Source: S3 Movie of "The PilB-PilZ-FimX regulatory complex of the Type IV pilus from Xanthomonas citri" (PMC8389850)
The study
Type IV pili are thin surface filaments that bacteria extend and retract; the surface movement they can power is called twitching motility. PilB is the ATPase that powers pilus extension. The authors study PilB and two cytosolic proteins, PilZ and FimX, using structures, binding assays, mutants and microscopy of living cells.

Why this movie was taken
To locate PilB in cells, the authors replaced the chromosomal pilB gene with a fusion to the green fluorescent protein msfGFP. This movie belongs to a set checking the behaviour of the fluorescently tagged strains. It is a single transmitted-light view (caption: bright field; methods: phase contrast) in grey, with cells dark; no fluorescence is shown, so PilB itself is not visible. Cells were spotted on a thin KB-agar slab with 2 mM CaCl2, with imaging after 4 to 6 h of growth. The printed clock (hh:mm) runs from 00:00 to 12:50 over 78 frames, about 10 min apart if evenly spaced. Scale bar 10 µm.

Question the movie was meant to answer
How do cells carrying msfGFP-PilB in place of normal PilB behave on a surface over time, and do they show twitching motility or not?

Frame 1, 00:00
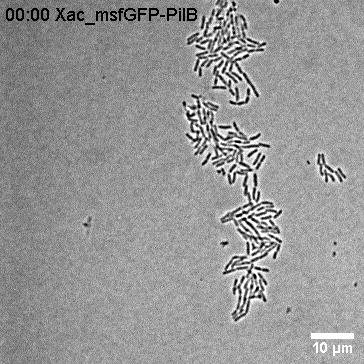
These are Xanthomonas citri cells, Gram-negative rods growing between divisions on a nutrient agar surface. In type IV pilus systems generally, PilB is a cytosolic ATPase docked at the base of the envelope-spanning pilus machine, where its ATP hydrolysis drives pilin subunits from the inner membrane into a growing filament. The tip sticks to a surface or neighbour, and a retraction motor, typically PilT, disassembles the filament and drags the cell forward. PilZ and FimX, which binds c-di-GMP in Xanthomonas, are thought to regulate the extension step through PilB. Here every PilB carries msfGFP, so the test is whether the tagged motor still supports twitching. If it does, cells should shift between neighbours and leave the colony edge; if not, colonies should spread only as growing cells push each other.

The cells have already grown for hours and form a string of single-layered microcolonies, plus a separate group of about ten that is probably a small clone. Many rods lie side by side or end to end, as recent sisters would, and some are long, probably close to dividing. The packing is loose, with open gaps and rods jutting from ragged edges. That would fit twitching, but growth and initial placement could also produce it, so one frame cannot show motility.

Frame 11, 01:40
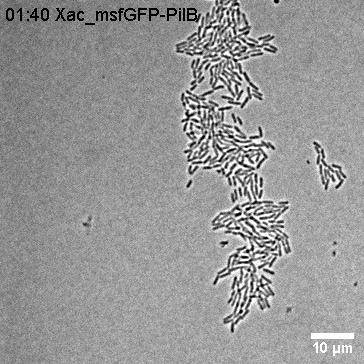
Growth and division are driving most of the expansion, with some individual rods also shifting in ways that hint at active movement. The separate clone goes from about ten cells to roughly fifteen, and its leading chain of end-to-end rods lengthens by about 3 µm. The large colonies fill their internal gaps and advance a few micrometres, so from about 01:30 the top two touch through short chains of rods. Elongating rods pushing on neighbours could account for this slow, fairly continuous spread.

Pushing explains less well the rods that lose contact. In the bay of the middle colony, a rod swings away from its neighbours and appears to divide, leaving two short daughters side by side. At the lower edge, a rod separates between 01:10 and 01:20 and then stays within about 2 µm of the colony. Pilus retraction could produce such moves, but so could post-division recoil or release of packing stress, and ten-minute sampling hides individual pulls. Twitching is therefore possible but not yet shown.

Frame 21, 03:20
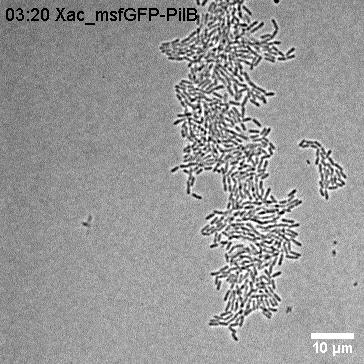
Growth still sets the overall pace, but rods at the edges keep changing partners faster than steady pushing easily explains. The microcolonies fill most of their gaps and fuse into a nearly continuous sheet, whose upper flanks advance about 4 µm. The separate clone grows from about 15 cells to a little over 20. Its leading chain bends toward the main colony by 02:30, then lengthens, as dividing rods hinged at their poles could do.

The rod that had detached at the lower edge is back in a chain with the colony by 02:00, and the chain's last rod swings outward by 03:20. In the bay, rods turn and change neighbours between 02:30 and 03:20. Near the top, rods stand apart at 03:00 but form a bent chain closer to the colony at 03:20.

These reversible moves fit short pilus pulls, so tagged PilB probably retains some function. Hinging and packing stress remain possible, and no rod clearly travels far from its group.

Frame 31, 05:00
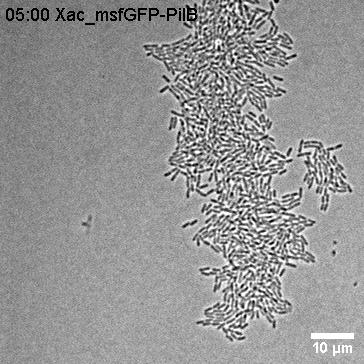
Rods now leave one group and join another, which is the strongest sign so far of twitching with tagged PilB. Near the separate clone, a pair of rods separates from the main colony's tip by 03:40. Rods there reach across the roughly 5 µm gap and touch the clone at 04:30, but by 04:40 the bridge is gone and extra rods lie along the clone's near flank. At 04:50 a second chain spans the gap higher up, and by 05:00 it too has broken. Probably pili gripped the neighbours or agar and retracted, pulling rods across. Growth could extend a chain, but it explains less well such quick breaks and transfer, though individual identities are uncertain at this sampling.

Movement is intermittent. In the bay, the detached rod stays within 1 µm of its place until about 04:20, while rods on both sides link up and enclose it by 04:30. Two rods stand off the lower colony at 03:50; one remains at 04:00, shifts about 2 µm by 04:20, then stays put and divides by 05:00.

Growth continues: the clone reaches about 35 cells, partly through newcomers, and the upper flank advances about 4 µm. A persistent bright spot in the upper colony may mark crowded cells tilting upward.

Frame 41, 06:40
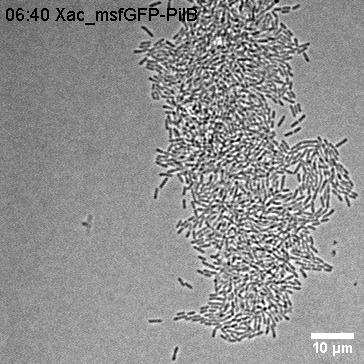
Rods now go beyond the colony edge, strengthening the case that msfGFP-PilB still supports twitching. Two rods stand off the lower colony's edge at 06:10 and 06:20. By 06:30 one rod lies alone on open agar, about 7 µm from the nearest cells. It is probably the detached rod of matching length seen at 06:20 near the colony's lower edge, which would mean a move of 5 to 6 µm in ten minutes; by 06:40 it has shifted only about another 1 µm. Growth moves a rod too slowly for this, and no neighbour touches it to push, so it probably pulled itself there by extending and retracting pili against the agar.

Movement remains intermittent: a rod that left the lower colony by 05:20 barely moves after 05:50 and looks divided by 06:40. Between the upper colony and the clone, detached rods regroup at each time point from 06:10.

Rods bridge to the clone again by 05:20, and this contact persists. A second link forms below, enclosing a shrinking gap as growth and incoming rods merge the groups. Mottled contrast spreading through the upper sheet suggests crowded cells are tilting or stacking into a second layer.

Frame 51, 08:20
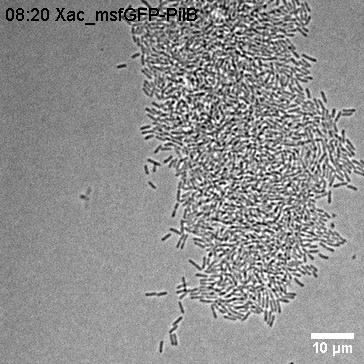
The rods are now spreading onto open agar, which is the clearest evidence yet that msfGFP-PilB supports twitching. The rod alone below the colony at 06:40 divides by about 07:00, and one short daughter swings aside by 07:10. From 07:20, other rods come off the colony's lower tip into the space between, and a broken trail of about six rods runs from the daughters back toward the colony by 08:20. Growth so far has needed roughly three hours to double cell number, so one rod could not produce that line. The others probably pulled themselves out by pilus retraction, perhaps gripping rods ahead. By contrast, the rod just beyond the lower colony's side chain stays in place and divides into an end-to-end pair, so movement remains intermittent. The field jumps about 6 µm after 08:00, carrying debris with it, so that shift is not motility.

Rods fill the gap beside the clone by about 07:10, probably by both active movement and crowding, and by 08:20 they have largely closed the notch above. The sheet's upper flank gains about 4 µm, while mottling across the merged sheet suggests further tilting or stacking.

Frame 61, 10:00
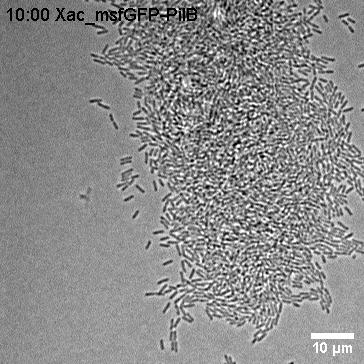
The rods now advance in groups as well as singly, in the raft-like way seen in other twitching bacteria, so msfGFP-PilB most likely still powers pilus extension. On the left flank, a protruding cluster still touches the colony at 09:40. By 10:00 about ten rods stand as a loose raft some 5 µm from the edge. Growth pushing from behind would keep contact, so the rods at the front probably pulled away together by gripping the agar and each other. Above them, two detached rods become a broken chain of four.

Narrow tongues of aligned rods also extend roughly 8–10 µm, one on the upper left flank and one at the lower right, where it partly encloses an empty pocket. Growth and alignment may help lengthen them.

By contrast, the outlying end-to-end pair stays put while other rods bridge to it, and the lower trail regroups around rods that barely move. Deeper mottling suggests that layering continues in the interior.

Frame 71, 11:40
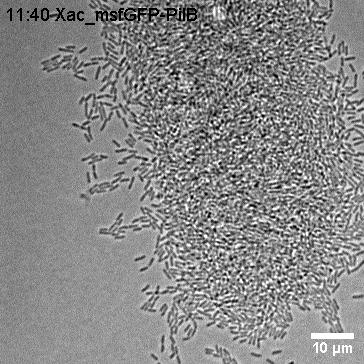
Rods now spread from the left flank by repeated detachment and regrouping, which is hard to explain without working pili, so msfGFP-PilB very probably supports twitching. At 10:30 a small cluster of two or three rods stands about 9 µm from the dense edge, and a similar cluster appears about 3 µm farther out by 11:10, before breaking up. With nothing behind it to push, it probably pulled itself along, although individual identities are uncertain.

The upper-left raft also leaves the colony, enlarges and carries its tip roughly 12 µm outward, often with only thin chains linking it back. By 11:40 several rafts and chains form a loose network over ground that was mostly bare. Until about 11:10 the dense edge behind them advances only around 2 µm, so bulk growth pressure alone cannot readily explain this spread; much of the interior's growth probably goes into layering.

Movement stays intermittent: the two outer rods of the former chain shift about 2 µm outward by 10:20, then hold position until about 10:50, when other rods begin to gather round them. The lower-right pocket fills, probably through growth and rearrangement together. Below the colony, a separate group reaching in from outside the imaged area enlarges toward it, so another colony is spreading too.

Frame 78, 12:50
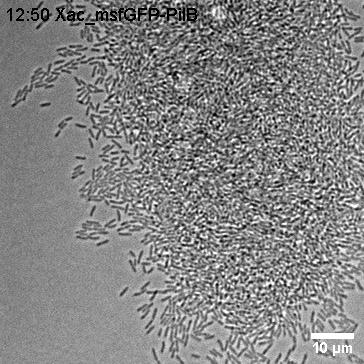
The bacteria finish by filling in behind their advance rafts, so active spreading and colony growth now combine. The upper-left raft bends downward and carries its tip about 11 µm outward, fastest between 12:00 and 12:20, and by 12:50 it is a narrow band of aligned rods reaching back to the colony. Lone rods and a small group stand ahead of the flank with nothing behind to push them.

The middle raft's front holds position while many rods crowd in behind it, forming a broad lobe by 12:30. Local division could not supply so many cells in under an hour, so rods must have entered from the colony, probably both twitching and pushed by growth. The lower margin also loosens into a network of rods, and by 12:50 it meets the group approaching from below, so some rods there come from another colony.

Overall, cells relying on msfGFP-PilB appear to twitch, intermittently and often in groups, so the tagged motor most likely works. Pilus-free spreading is a real alternative for dense fronts, because X. citri also slides on soft agar and pilB mutants slide more (PMC4804567); rods standing alone ahead of the flank fit it less well. Whether tagged PilB matches normal PilB, and whether all movement depends on pili, needs wild-type and pilB-deletion controls.

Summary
Xanthomonas citri rods grow and divide on agar while, probably, type IV pili pull some of them about. PilB is known to power pilus extension; retraction then drags the cell. Here every PilB carries msfGFP, and neither pili nor PilB is visible.

From 00:00 to about 03:20, growth dominates: loose single-layered microcolonies fill their gaps and fuse, while edge rods swing, separate and rejoin. Between 03:40 and 05:00, rods appear to transfer from the main colony to a separate clone, which later merges with it. By 06:30 a lone rod stands about 7 µm from its nearest neighbours, probably after moving 5 to 6 µm in ten minutes. It divides by about 07:00, other rods come off the colony's tip, and by 08:20 a broken trail lies below the colony. Around 10:00 a loose raft separates from the left flank. Through 12:50, rafts and chains detach, regroup and carry their tips outward, while rods fill in behind; the lower margin meets a group arriving from outside the imaged area. The interior becomes mottled, probably as crowded cells tilt or stack.

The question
The movie answers the question partly, with good support for twitching. Cells carrying msfGFP-PilB grow, divide and very probably twitch, intermittently and often in groups. The best evidence is the isolated rod at 06:30, the loose raft at 10:00, the detached clusters from 10:30 to 11:10, and the advancing upper-left raft at 12:00–12:20. These rods move into open agar without visible neighbours pushing them, while the dense edge behind advances less. Changes before 03:20 could reflect growth alone. Ten-minute sampling hides individual pulls and cell identities, and the field jump after 08:00 is not motility. The paper's companion movies of tagged FimX, PilZ and PilQ strains, and a second movie of this strain, also show detached rods at the colony edge, but none is a non-twitching control. X. citri can also slide, and pilB mutants slide more (PMC4804567), so spreading alone does not prove pilus function. Pilus dependence and normal PilB performance need pilB-deletion and wild-type controls.

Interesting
1. Outward spreading becomes conspicuous only after about 06:00. In companion movies, rods already stand off a tagged-FimX colony in the first 90 minutes, and off a large tagged-PilZ colony by 06:30 while a small clone beside it stays compact. Density signals, nutrient depletion, changing c-di-GMP or a changing agar surface could promote it; more edge cells could also simply make it easier to see. The timing here is fairly clear, the cause unknown, and one movie per strain cannot separate strain from colony size. Varying the starting density and adding a c-di-GMP reporter would help.

2. Rods often advance as aligned rafts, and others later fill in behind. Pili may grip neighbours, or leaders may alter the surface and ease followers' passage. In Pseudomonas aeruginosa, similar leading-edge rafts are missing in a pilin mutant (PMC4355966). Rafting is clear, leadership a guess. Imaging every few seconds with labelled pili and sparsely marked cells could separate these.

3. Some edge rods hold position and divide while others nearby move, as around 05:00 and 08:20. Cells may differ in pilus activity or PilB regulation, or local agar may hold some. I am moderately sure of the difference. Tracking lineages alongside msfGFP-PilB fluorescence would test whether PilB position or amount predicts movement.

